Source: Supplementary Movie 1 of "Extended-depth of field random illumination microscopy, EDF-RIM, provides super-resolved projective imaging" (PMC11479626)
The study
The authors combine random illumination microscopy (many speckled illuminations per image, reconstructed from the variance of the raw images) with a detection that gathers light from a range of depths at once, and test it on cells and tissues.

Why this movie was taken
It is one of a pair comparing ways of filming a live, thick sample. It shows a Drosophila embryo at the onset of mitotic domain formation during gastrulation. The only marker is Myosin II (Myosin:TagRFP), shown in grey; brighter means more Myosin signal. No treatment is mentioned. Single panel: each frame is an EDF-RIM projection of about 13 µm along the optical axis, so structures at different depths appear in one plane. The companion movie sums planes taken one after another by 2D-RIM. White arrows, added by the authors, point to Myosin-based cytokinetic rings in dividing cells. There are 35 frames; no clock or scale bar is visible in the frames supplied, and the frame interval and total duration are not given in the text available.

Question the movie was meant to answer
What does Myosin II do over time in dividing cells of the embryo, and how well can it be followed with this imaging method?

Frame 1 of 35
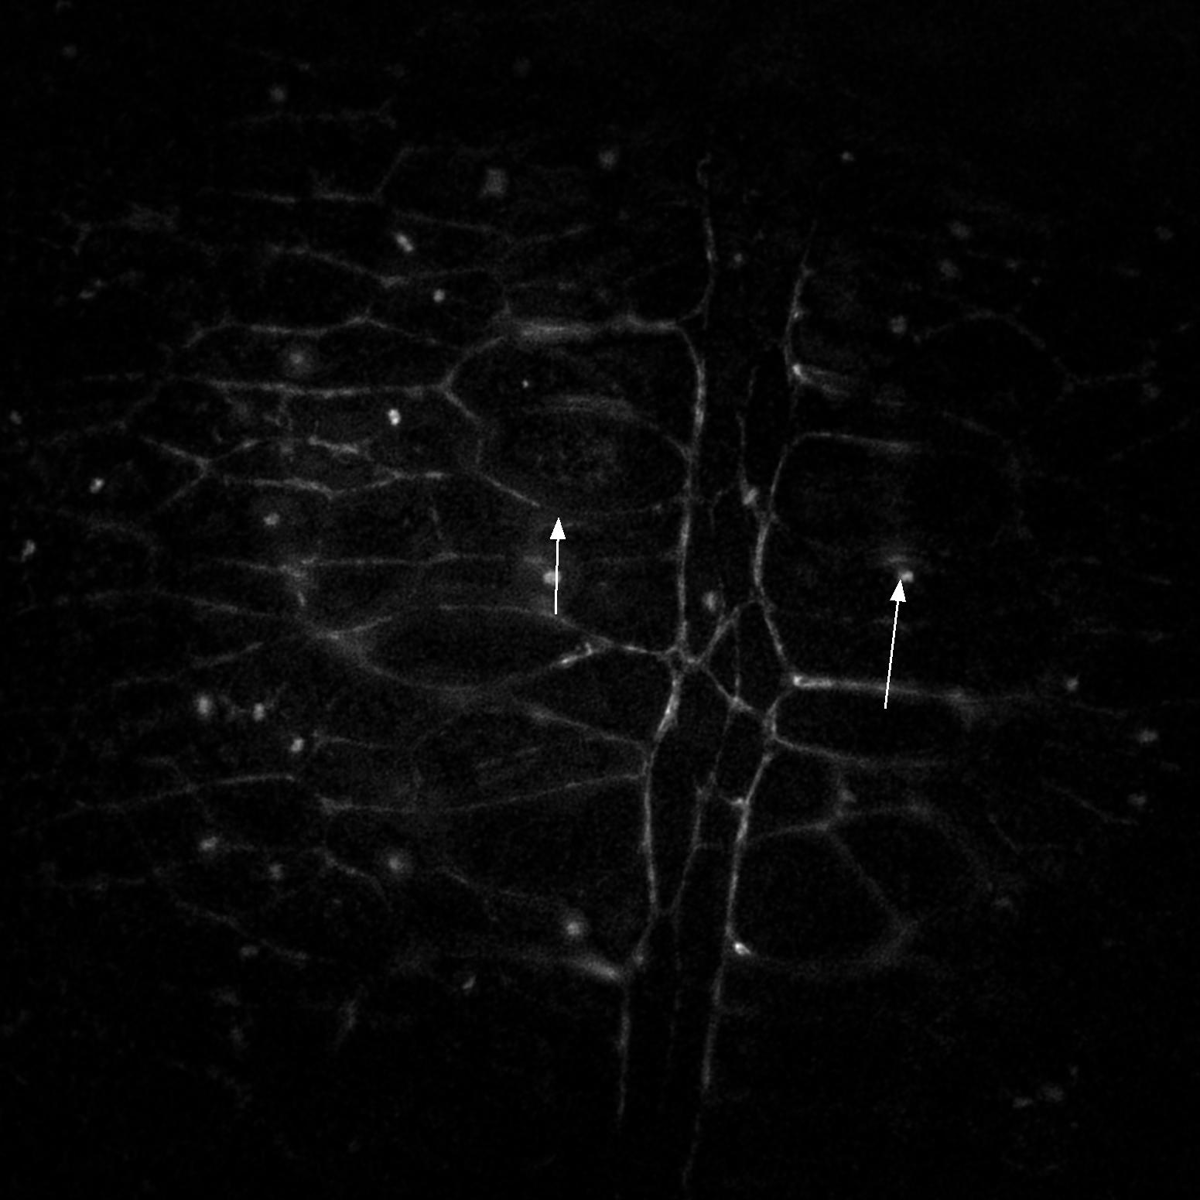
This is the surface epithelium of a gastrulating Drosophila embryo, where non-muscle Myosin II pulls on actin to tension cell junctions and, in dividing cells, to drive the cytokinetic ring. After cellularisation the cells wait in G2 of cycle 14. In other work, local String/Cdc25 expression releases groups of them together as mitotic domains. Each cell rounds up and, after anaphase, Rho1 activated by Pebble/Ect2 recruits Myosin to the equator, where the ring constricts until only a midbody remains. The movie asks whether this Myosin can be followed while its neighbours keep junctional tension.

Now Myosin mainly outlines cell borders. It is strongest in two nearly continuous cables flanking a strip of narrow cells, probably the ventral midline with its mesectoderm; such cables are known to form at the mesectoderm-ectoderm boundary (PMC12951602). Several large, smooth-contoured cells next to the strip look rounded for mitosis, though without a chromosome marker their phase is a guess. In the cell beside the right-hand cable, diffuse Myosin already thickens at mid-length on both long edges, probably the first equatorial accumulation; a compact focus at the arrow tip lies just outside it. The oval cell above the left arrow has faint internal Myosin, a broad stretch along its far edge and no distinct ring. Other scattered puncta cannot be assigned, because the projection merges about 13 µm of depth.

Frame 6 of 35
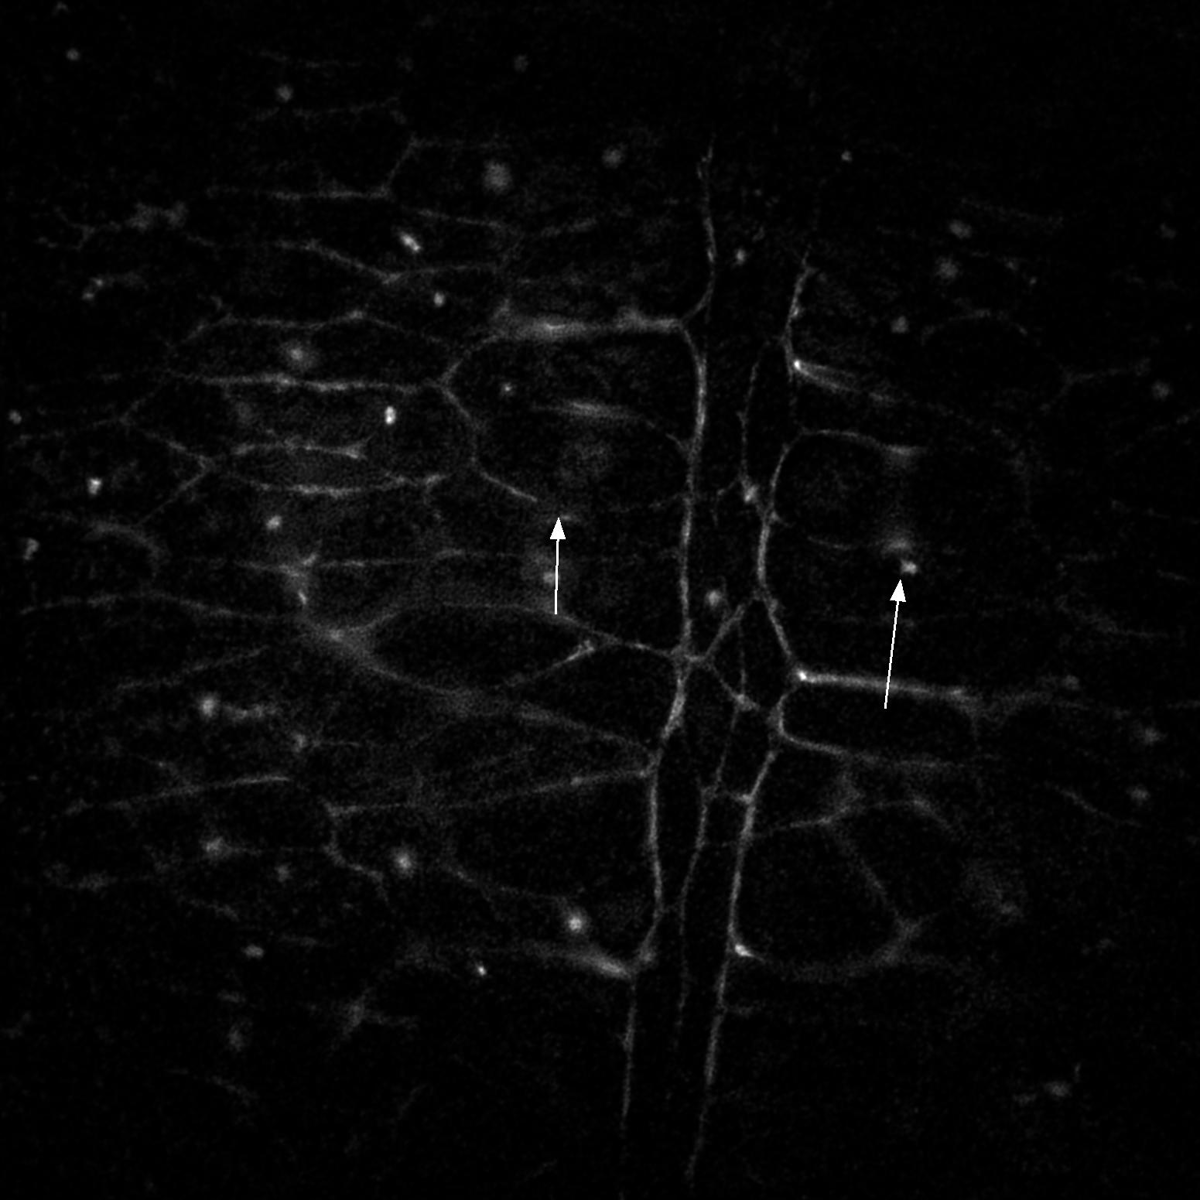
The cell beside the right-hand Myosin cable is now furrowing. Myosin has tightened into a patch on each of its long edges at about mid-length, with faint haze reaching inward from both, as expected of a wide, early cytokinetic ring seen nearly edge-on. Both edges have bent inward and the patches have closed about a sixth of the distance between them, so the ring has begun to constrict, presumably as its motors slide actin filaments and draw in the attached membrane. The compact focus at the arrow tip stays just outside the furrow and drifts along with the nearer edge.

The cell above the left arrow probably lags behind. Myosin has become more compact on its far edge, a faint patch sits at the arrow tip, and the internal haze has contracted, but no clear furrow is visible, so ring assembly is only likely. The midline cables hold their position and brightness, so junctional tension probably persists while these neighbours divide.

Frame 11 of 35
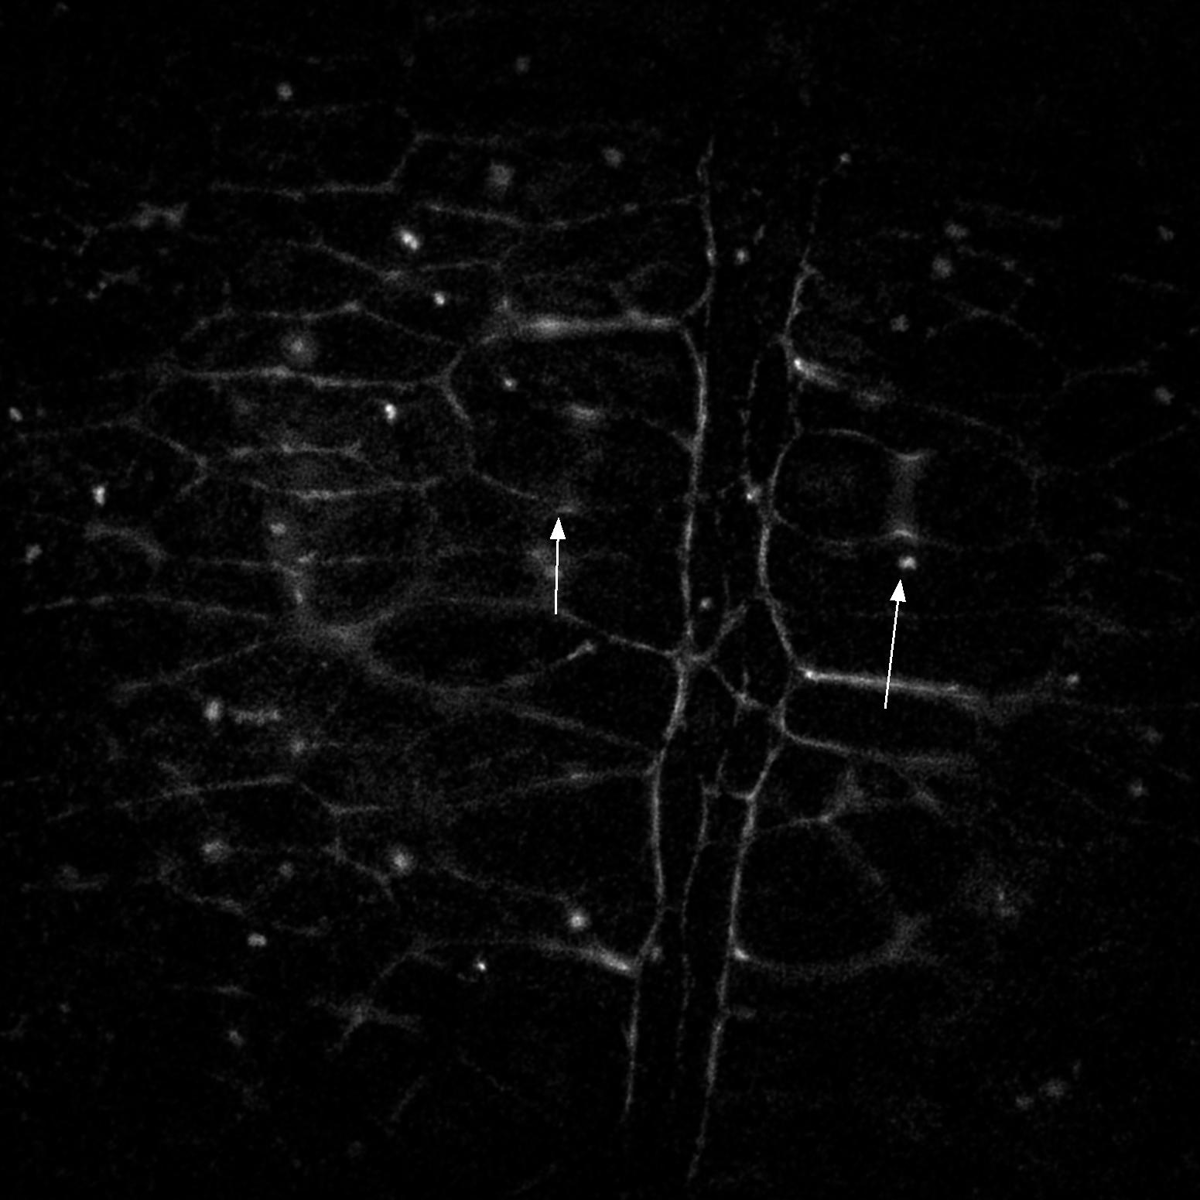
The ring in the cell beside the right-hand cable keeps constricting, and Myosin now links its two edge patches as a nearly continuous band across the cell. The patches have moved closer by roughly a fifth, steadily and mostly from the arrow side, while the membrane bends into sharper notches between two rounding daughter halves. Myosin concentrates as the ring shrinks, either because existing filaments are compacted or because more are recruited; brightness alone cannot separate these. The compact focus at the arrow tip now sits clearly outside the furrow, so it is not the ring edge, and its identity stays open.

The cell above the left arrow has probably begun furrowing too. Its far-edge Myosin has shortened into a compact patch, the arrow-tip patch has strengthened, and the two have drawn slightly closer, with only faint haze between. This supports the lag I suggested. The midline cables barely move, so these divisions are not visibly disrupting them.

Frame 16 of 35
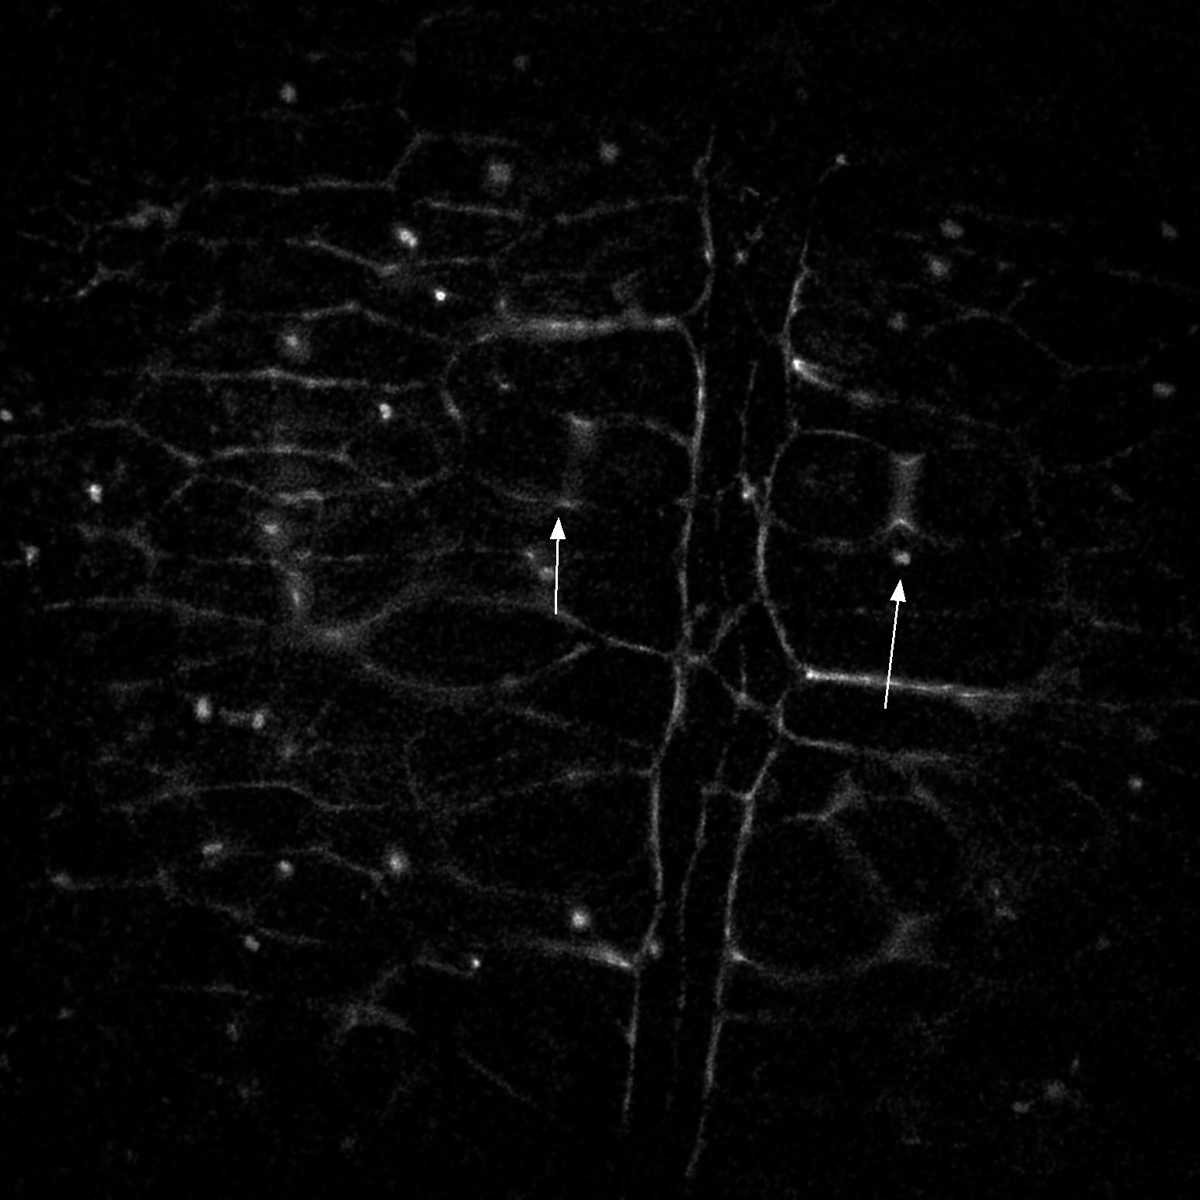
The cell above the left arrow is now clearly in cytokinesis, which confirms the furrowing I had called probable. Myosin bridges its two edge patches as a faint band, and both patches have moved inward, closing the gap by roughly a sixth. The far membrane now dips into the band, so the ring is probably pulling on the cortex it is anchored to. Its weaker, wider band fits an earlier stage than in the cell beside the right-hand cable.

There, the ring keeps narrowing by a similar or slightly smaller fraction, again mainly from the arrow side, where the membrane is drawn into a sharp chevron while the opposite side barely moves. In other epithelia, such lopsided closure can reflect unequal anchorage or resistance from neighbours; that is only a guess here. The compact focus outside drifts the same way but falls slightly behind, so it may be loosely coupled to the furrow. The midline cables still hold their positions.

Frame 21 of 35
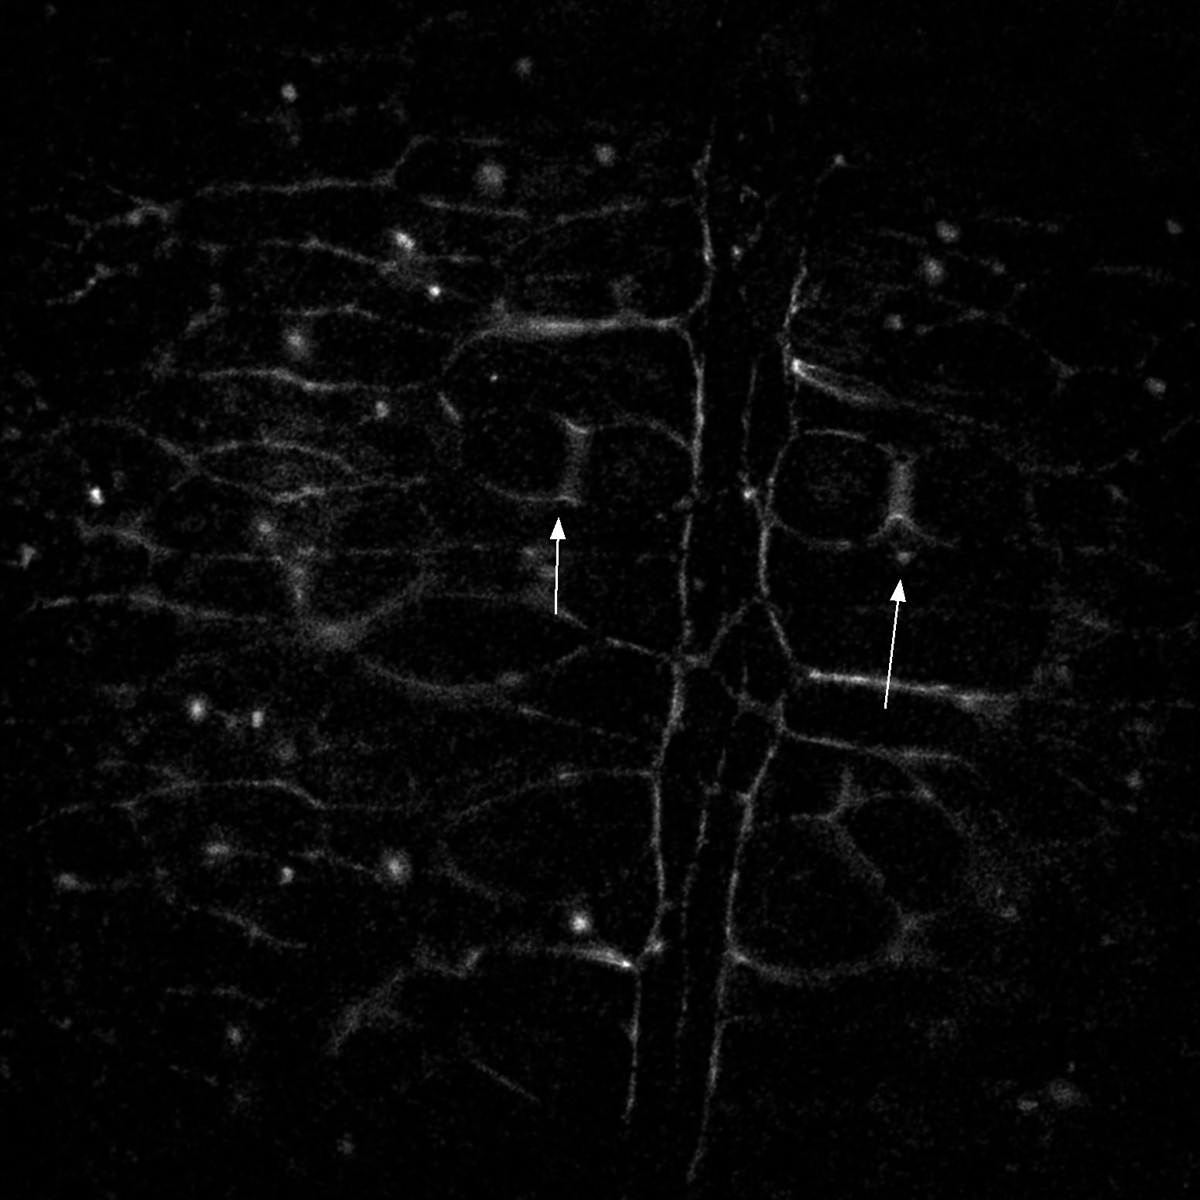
Both rings keep constricting, and the older one beside the right-hand cable is starting to part from its surroundings. Its band shortens by at least another sixth, and Myosin within it becomes denser. At the far edge the bright patch fades and the end of the band draws inward, leaving the first small dark gap between ring and outer membrane; at the arrow side Myosin stays concentrated at the tip of the chevron. The far side now moves at least as much as the arrow side, so the earlier lopsidedness is easing. Adherens junctions between a dividing cell and its neighbours are known to disengage at the furrow (PMC7125961), and this gap could be such a release, though no adhesion marker shows it and the merged depths could also separate the two signals. The compact focus outside the chevron dims and barely moves, so it is not clearly coupled to the furrow.

In the cell above the left arrow, the Myosin band has become more even and better defined, and its edge patches close by roughly a sixth, with both sides moving in. The cortex on either side now outlines two rounding daughter halves, so Myosin is probably gathering into a tighter ring.

The midline cables keep their positions, although the stretch of the right-hand cable beside another large rounded cell dims by about a fifth.

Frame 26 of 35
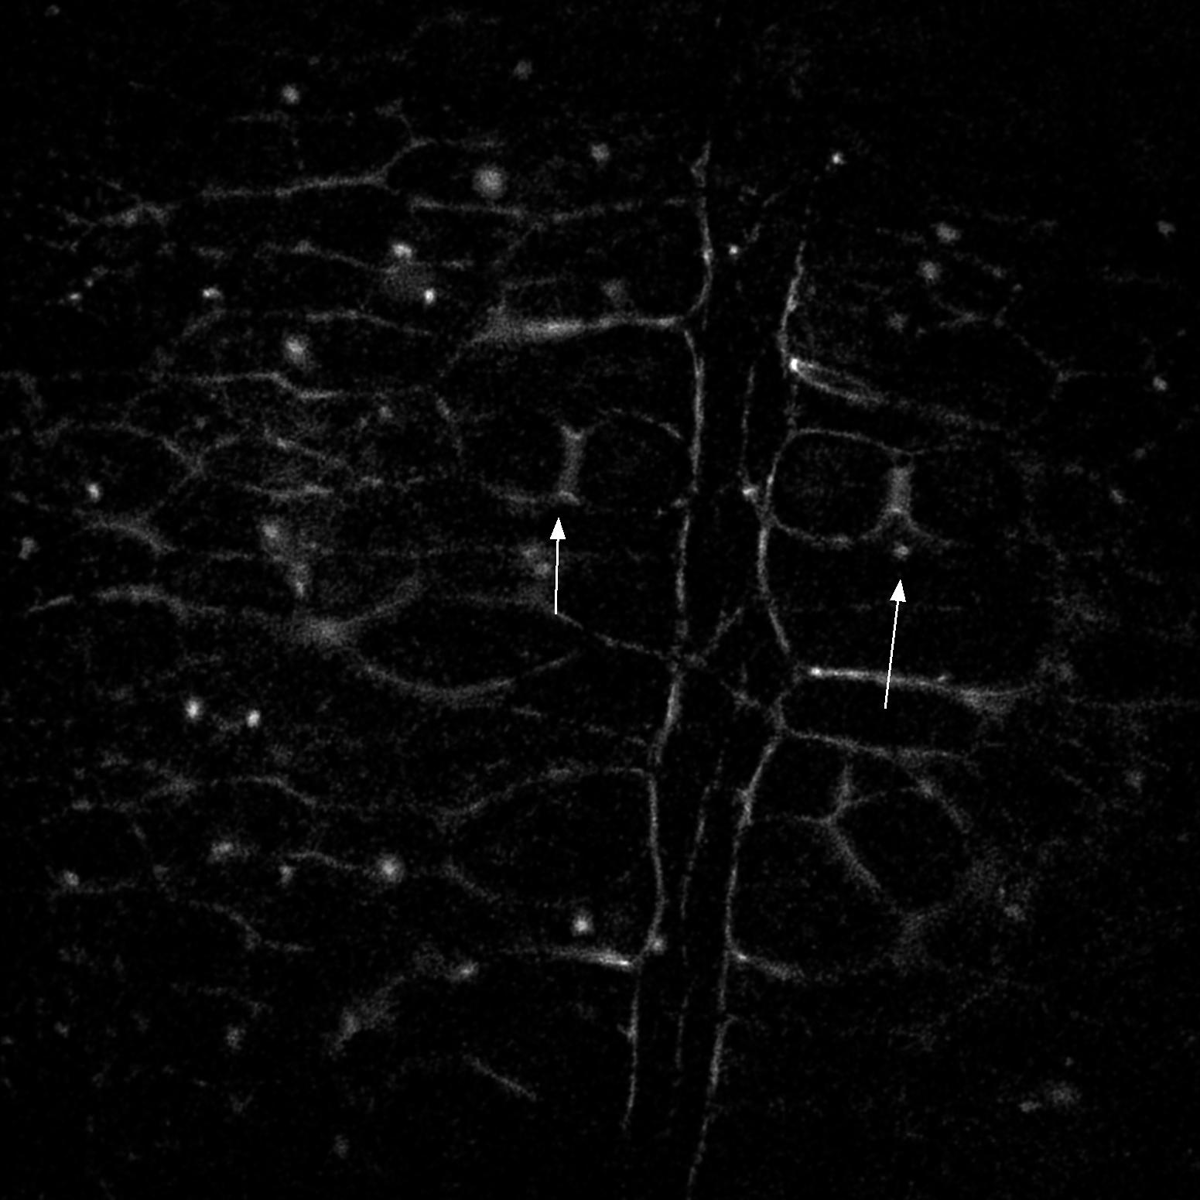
The older ring beside the right-hand cable has separated from the membrane on its far side while it goes on closing. Myosin fills a short, denser band that has drawn in from both ends, and a dark gap now lies between its far end and the outer membrane, which has sprung back from a notch to a nearly smooth line. This fits release of the neighbour's membrane from the ring, so the motor can shorten without dragging that neighbour along; depth overlap in the projection remains an alternative. On the arrow side the chevron is still attached and drawn deeper, with the compact focus moving in slightly.

In the cell above the left arrow, the edge patches close by roughly a seventh, the far edge moving somewhat more than the arrow side, and Myosin still joins the furrow membrane at both ends. Neither ring has reached a midbody-like point.

Farther along the right-hand cable, two large cells share an oblique border, and Myosin on that border has roughly doubled while the border starts to bow toward the cable. The outer curved edge of the cell next to the cable is losing Myosin at the same time. Tension is probably rising in the cell on the lateral side of the border, as at mitotic rounding. The cables keep their positions.

